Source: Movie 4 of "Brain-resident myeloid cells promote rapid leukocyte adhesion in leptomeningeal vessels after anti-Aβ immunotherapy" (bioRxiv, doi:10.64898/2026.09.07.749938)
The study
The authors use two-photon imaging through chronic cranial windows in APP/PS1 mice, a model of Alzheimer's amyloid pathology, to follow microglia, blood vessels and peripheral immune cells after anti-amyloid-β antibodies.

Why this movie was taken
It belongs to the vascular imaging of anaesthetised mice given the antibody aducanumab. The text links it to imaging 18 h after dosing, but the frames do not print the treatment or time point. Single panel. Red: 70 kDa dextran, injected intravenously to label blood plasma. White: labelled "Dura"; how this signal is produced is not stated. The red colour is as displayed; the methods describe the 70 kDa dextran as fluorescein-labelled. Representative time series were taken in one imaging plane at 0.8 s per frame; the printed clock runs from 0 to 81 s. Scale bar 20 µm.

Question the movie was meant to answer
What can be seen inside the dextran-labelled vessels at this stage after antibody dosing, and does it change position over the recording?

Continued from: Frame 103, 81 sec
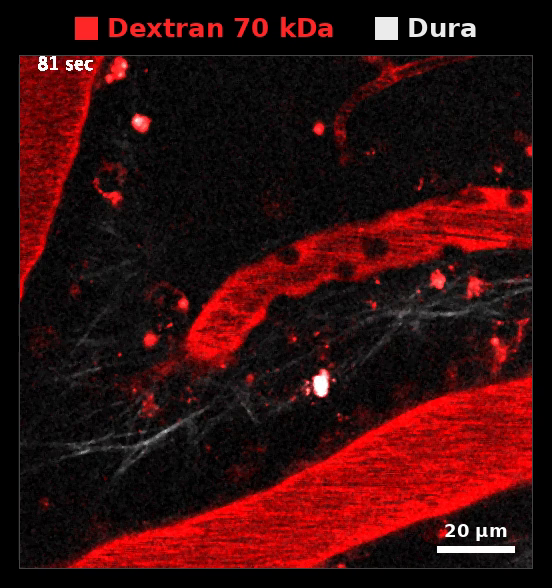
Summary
A surface vessel slows some blood cells while plasma keeps flowing around them. Dextran labels plasma, so excluded cells appear as dark bodies; the slow ones are probably leukocytes gripping endothelium. They show three behaviours.

Some creep. The leading cell rolled at about 2 µm/s until 6 s, braked by 10 s, then crept at 0.2 µm/s until 39 s and about 0.1 µm/s afterwards. A cell on the opposite wall crept throughout, about 12 µm in 81 s (0.15 µm/s). A roller that entered by 53 s slowed from up to 5 µm/s to under 0.3 µm/s by 73–78 s.

Some pass. Cells crossed at about 4 to 20 µm/s, most clearly at 14–17, 34–39 and 44–49 s. Several slowed on the way.

A few hold. One body on the opposite wall downstream stayed within about 1 µm from roughly 19 to 60 s. One on the lower wall apparently rolled in at about 62 s and stayed fixed to the end. In contrast, a neighbour on the opposite wall let go and left by 26 s. I saw no leak or exit.

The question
The movie largely answers it. The middle vessel contains rounded, dextran-excluding bodies about 5–7 µm across, and most change position, all in one direction. The leading cell travels about 24 µm from 0 to 81 s, mostly before 18 s, while tracer-filled cells outside shift by less than 0.5 µm. So the vessel holds a mixture of rolling, creeping and adherent cells.

Speed, size and plasma exclusion favour leukocytes, but no marker identifies them. Without printed treatment, time point or a control recording, the frames cannot attribute this traffic to aducanumab.

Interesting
1. Two rollers, about 11 s apart, slowed and stalled for roughly 2 s beside the same fixed body (39–41 and 50–51 s), then vanished. A sticky endothelial patch, contact with the held cell, or slow flow in its lee could explain this; both cells also faded, so focus may contribute. Confidence is low with two cells. In other Alzheimer's models, neutrophils arrest and crawl preferentially in vessels with amyloid deposits (PMC4753285). Map stopping sites against labelled amyloid, ICAM-1 and E-selectin, measure local flow, then block selectins or integrins separately.

2. The creeping cells move downstream at about 6–10 µm/min, between rolling and the slow crawling reported in injured cortical venules, where cells ended about 49 µm from their start after 30 min and some went upstream (PMC9128835). They may be patrolling monocytes, crawling neutrophils, or cells dragged along by flow. I am fairly sure of the motion, not its mechanism. Label Ly6C, Ly6G and CX3CR1, image for longer in three dimensions to look for upstream movement, and block LFA-1 or Mac-1.

3. Dextran fills cell-like bodies outside the vessels while the interstitium stays mostly dark and does not brighten. Meningeal macrophages may have cleared earlier leakage, perhaps from permeable dural vessels; autofluorescence could contribute. Confidence is moderate for uptake, low for source. Image before dextran, follow its accumulation, and stain for CD206, comparing treated and control mice.

